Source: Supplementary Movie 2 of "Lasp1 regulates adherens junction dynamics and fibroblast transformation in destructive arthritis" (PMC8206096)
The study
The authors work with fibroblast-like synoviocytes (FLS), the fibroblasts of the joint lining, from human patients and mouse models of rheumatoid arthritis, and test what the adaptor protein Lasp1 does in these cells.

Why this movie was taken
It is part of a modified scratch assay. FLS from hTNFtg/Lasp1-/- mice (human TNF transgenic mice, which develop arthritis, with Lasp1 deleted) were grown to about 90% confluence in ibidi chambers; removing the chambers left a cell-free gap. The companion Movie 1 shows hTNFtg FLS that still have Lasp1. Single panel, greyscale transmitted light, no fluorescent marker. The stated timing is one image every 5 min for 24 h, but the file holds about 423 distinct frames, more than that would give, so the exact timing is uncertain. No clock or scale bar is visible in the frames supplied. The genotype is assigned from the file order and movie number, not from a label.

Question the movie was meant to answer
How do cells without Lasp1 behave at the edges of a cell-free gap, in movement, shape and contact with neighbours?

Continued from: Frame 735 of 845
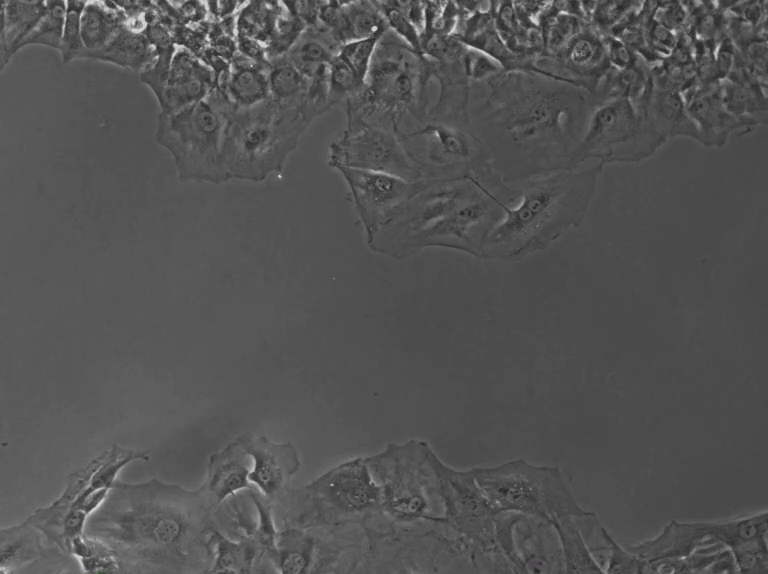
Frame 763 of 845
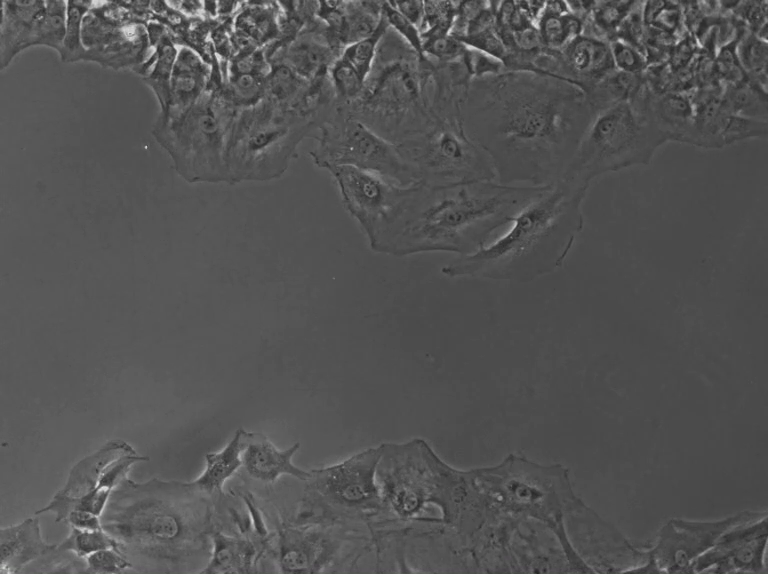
The leader is again gaining ground by reaching around its neighbours rather than leaving them. The taut thread behind it shortened to a stub early and then disappeared, while its body lengthened into a spindle with a bright border against the follower, and later a long process crept past the group's front edge. Release of the rear probably let contraction reshape the body while actin growth extended the process. Its outer margin drew in slightly to a dark ridge, and its two rimmed nuclei were squeezed along the spindle but stayed separate and paired throughout.

The incurved edge between the lobes, long nearly fixed, is now narrower and shallower as flank cells spread across it, so its tension no longer prevents filling.

Opposite, the sisters abruptly withdrew their broad lamellae into spiky, granular shapes. A bright cleft opened between their rear parts and then narrowed again, but they stayed joined toward the gap, so they pulled apart only in part. One then extended a process that meets or nearly meets the adjacent front. Nearby, a cell spread a lamella where the slender bodies lie.

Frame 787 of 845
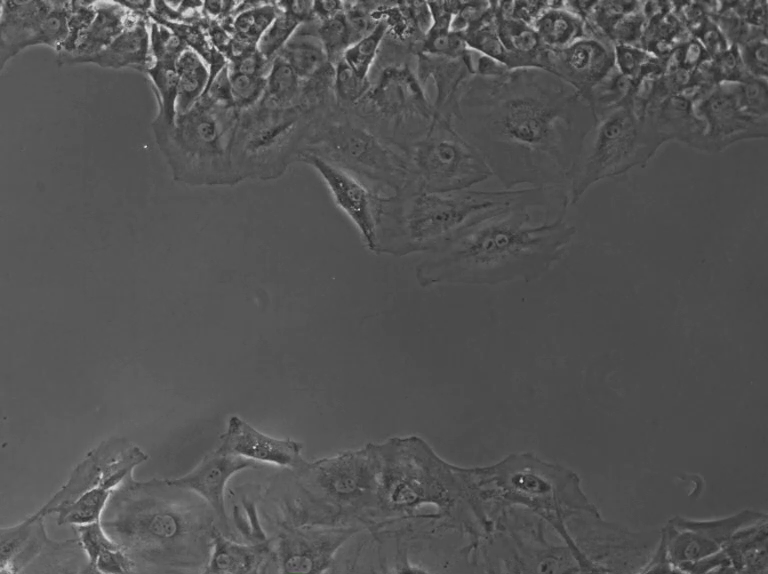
The daughter cell on the incurved flank has pulled itself taut instead of spreading. Its scalloped lamella withdrew gradually, and its body thickened into a narrow, granular spindle with a smooth, concave free edge, held between a point at the other lobe and the group's forward corner. Actomyosin tension between two firm end adhesions would produce this. The small notch behind its inner point closed early as lamella joined the lobes there, so contact grew while this cell lost area.

The leader did the opposite: its body flattened, its bright border faded and its forward process widened into a lamella that gained a little ground, probably through renewed actin-driven spreading. Its two rimmed nuclei stay side by side. Behind the leading group, a thin, lens-shaped space with a bright rim is widening between the spread follower and the flat cell behind it, probably where forward traction draws their margins apart.

Opposite, the sister nearer the adjacent front thickened and shortened, now apparently joined to that front, while the other flattened; they remain connected above a bright, arched edge, probably tensed. No cell has detached.

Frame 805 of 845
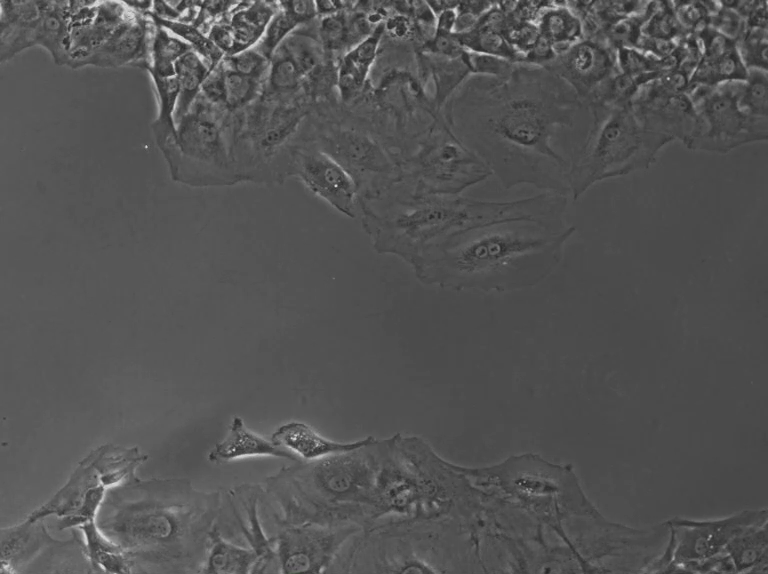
The opposite border's sisters are gripping each other better than the cells behind them. The granular one crept farther along the front, reaching ahead while its tail thinned toward its sister, then shortened into an oval. The other sister, probably pulled by that link as well as contracting itself, lost its long tether along the border and then its rear foot. It now sits as a compact, pointed cell raised beside the gap. Only a process, touching its sister and perhaps the front, appears to hold it, so this is near-detachment rather than escape.

The taut daughter on the incurved flank abruptly lost its forward anchor: its far tip snapped back and the body shortened, exposing the follower's ruffled margin. That supports stored tension, but the forward adhesion was less firm than I proposed.

The leader's lamella broadened and merged into a rounded group edge with little forward gain, and its two nuclei remain paired. The lens-shaped space behind the group widened again, with a smooth, curved front rim, so the group is losing contact at its rear even as its front edge closes up.

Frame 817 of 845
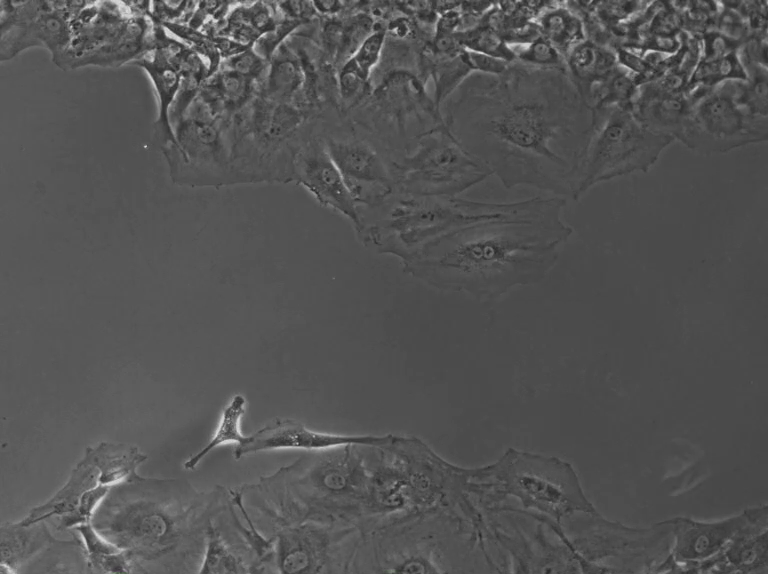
The more exposed of the opposite border's sisters is turning toward the gap and loosening its hold on the other. Its linking process first slid alongside her, then shortened to a stub, while a knob-tipped process extended into the gap and another lengthened back toward the border without visibly reaching it. Pulling between these new ends probably narrowed and reoriented the body as rear contraction withdrew the link. The granular sister remained anchored to the front, flattened into a spindle and sent a thin, ruffled lamella to the retreating stub. They barely touch now, and may briefly have parted midway, so cohesion seems to depend on her renewed protrusion as much as on a stable junction. Clear escape is still unproven.

The daughter on the incurved flank recovered from its snap-back: it flattened and extended a ragged lamella back to the follower, so losing its forward anchor was temporary. The leader's thin lamella gained slight ground, while its two rimmed inner bodies stayed paired, further supporting two nuclei.

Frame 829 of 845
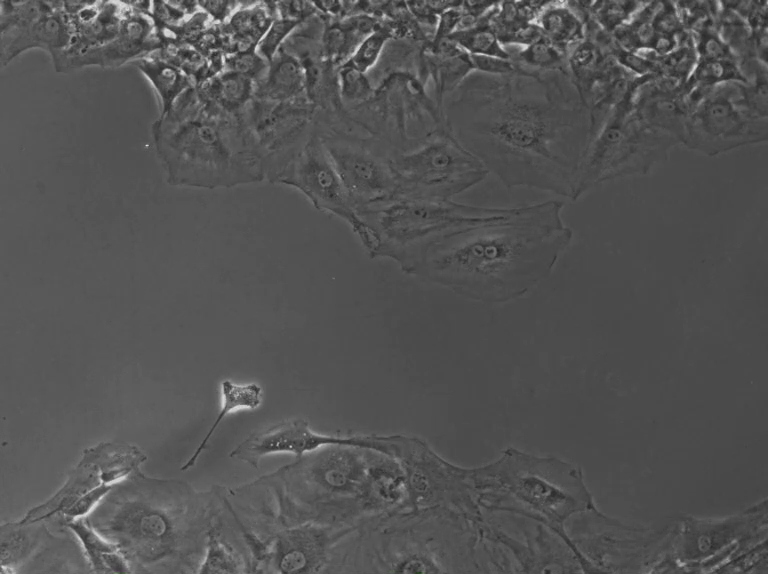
The more exposed sister on the opposite border has now let go of its neighbours and moved into the gap as a single cell, so cohesion without Lasp1 is not absolute. Its linking stub disappeared first; then the body shifted forward and drew up into a compact, refractile head with several short, ruffled corners. The rear process thinned to a taut fibre whose foot hardly moved and shows no visible contact with the border. Actin protrusions and new adhesions at the front probably pull against this old anchor while contraction gathers the body, though very thin membrane could be missed. Her sister spread a lamella toward her but did not reach, so renewed protrusion could not restore the contact this time.

The daughter on the incurved flank flattened further, keeping a narrow process to the follower, which supports recovered adhesion. A dark, tapered cell at the other lobe's outer flank withdrew its long tip as the border there stayed covered. The leader barely advanced; its paired nucleus-like bodies persist.

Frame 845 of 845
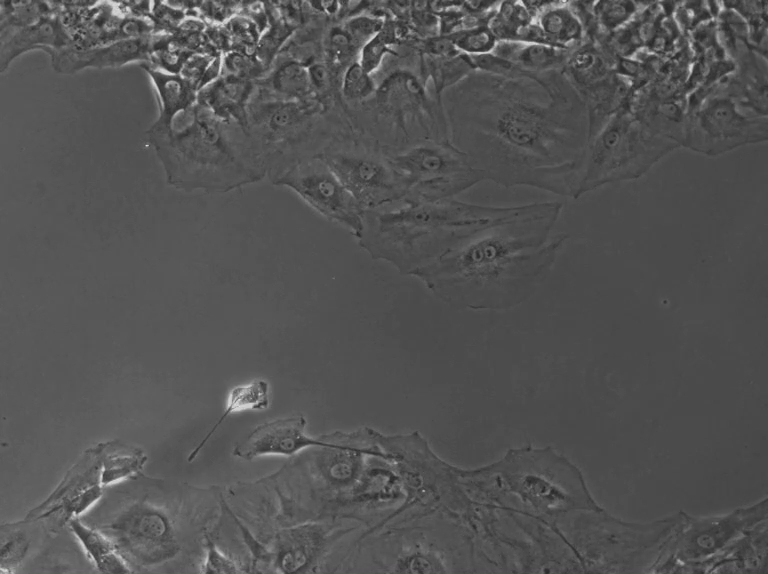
The detached sister remains alone in the gap but makes little headway. Its head first pushed out thin, pointed lamellae from two corners, then abruptly withdrew one side and contracted into a refractile body. The new adhesions there were probably too weak to hold. Meanwhile, the foot of its taut rear fibre slid slowly toward the body, so that anchor is yielding rather than fixed. Its sister flattened into a broad, curved lamella facing the gap while her tail thinned to a thread still tied to the front, but she did not regain contact.

In the leading group, the daughter on the incurved flank shortened its narrow tip yet still abuts the follower. The leader's outer corner drew in and its forward edge barely moved, its paired nucleus-like bodies now pressed together.

The movie ends with the gap open. Most border cells stayed connected through protrusion, contraction and division, and the only clear escape followed a division; attributing this to Lasp1 loss needs the control movie.

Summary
Synovial fibroblasts close a gap by extending actin-driven lamellae, gripping the substrate and contracting their rear, while adherens junctions couple neighbours. Clock times are uncertain, so I give frames of 845. At frame 1 the packed border was nearly straight. By 107 lamellae had scalloped it, and by 213 to 425 leaders with followers advanced as lobes separated by smooth, probably tensed arcs. The opposite, sparser border mostly spread sideways into a continuous front.

Divisions recurred at both borders. One at 63 to 75 supplied the first leader with a follower, which overtook it by about 267 and led from then on. An opposite cell very probably divided at 391 to 403 and another at 627 to 633. From 639 to 673 roundings clustered and interrupted migration: the leader, then its neighbour, then two more opposite cells. From 701 to 763 these cells respread and rebuilt contacts, and the arc between the lobes began to fill. The leader then regained ground with two nuclei, while a lens-shaped space widened behind its group (763 to 829). On the opposite border two sisters parted, rejoined and loosened again, and by 829 one was alone in the gap. At 845 the gap was narrower but open.

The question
These cells still polarise, protrude and move their nuclei forward (107, 213, 531). They advance mainly as connected groups; most openings between neighbours close again (319 to 531), though the late one behind the leading group did not. Their shape cycles between broad lamellae, spindles and compact bodies (531, 763, 845). Contacts are durable but not absolute: one daughter left briefly and returned (673 to 701), then one sister escaped (829, 845).

Beside Movie 1, taken as the hTNFtg control, coverage here is slower. Open area fell from about 88% to 47% of the field here, against 79% to 16% there, and the control's lobe reached the opposite border at about 673 to 701 while this one never did. The control also advanced as a broad, connected lobe between smooth arcs, so that pattern is not special to Lasp1 loss. This is one movie per genotype, with different starting positions, equal timing assumed and genotype inferred from file order. Contact here means touching outlines, since junctions are unlabelled, so whether cohesion differs remains open.

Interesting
The leader became binucleate. It arose from the division at 63 to 75, rounded at 639, respread without a visible furrow, and from about 719 to the end carried two rimmed bodies with their own nucleolus-like spots. Cytokinesis probably failed; fusion is less likely. I am confident of two nuclei, less so of their origin, and cannot link it to Lasp1: the six other border cells I followed through rounding all ended as two bodies. Nuclear and membrane reporters, with binucleation counts in both genotypes, would test this.

Division may both build and break the front. One early daughter became a follower and then the leader, whereas the only clear escape was also a recently divided cell (663 to 829). Rounding removes spread contacts, and where a daughter respreads may decide which way it goes. With few cases, I hold this weakly. Tracking dividing and non-dividing border cells with labelled cadherin-11, with and without proliferation block, would test it.

The incurved edge between lobes moved only about a quarter as far as the leading lobe from 213 to 531, then filled as flank cells and daughters spread (735 to 845). A contractile actin bundle may restrain the front until neighbours bridge it. I am moderately confident; laser cutting, phospho-myosin staining or myosin inhibition would test it.

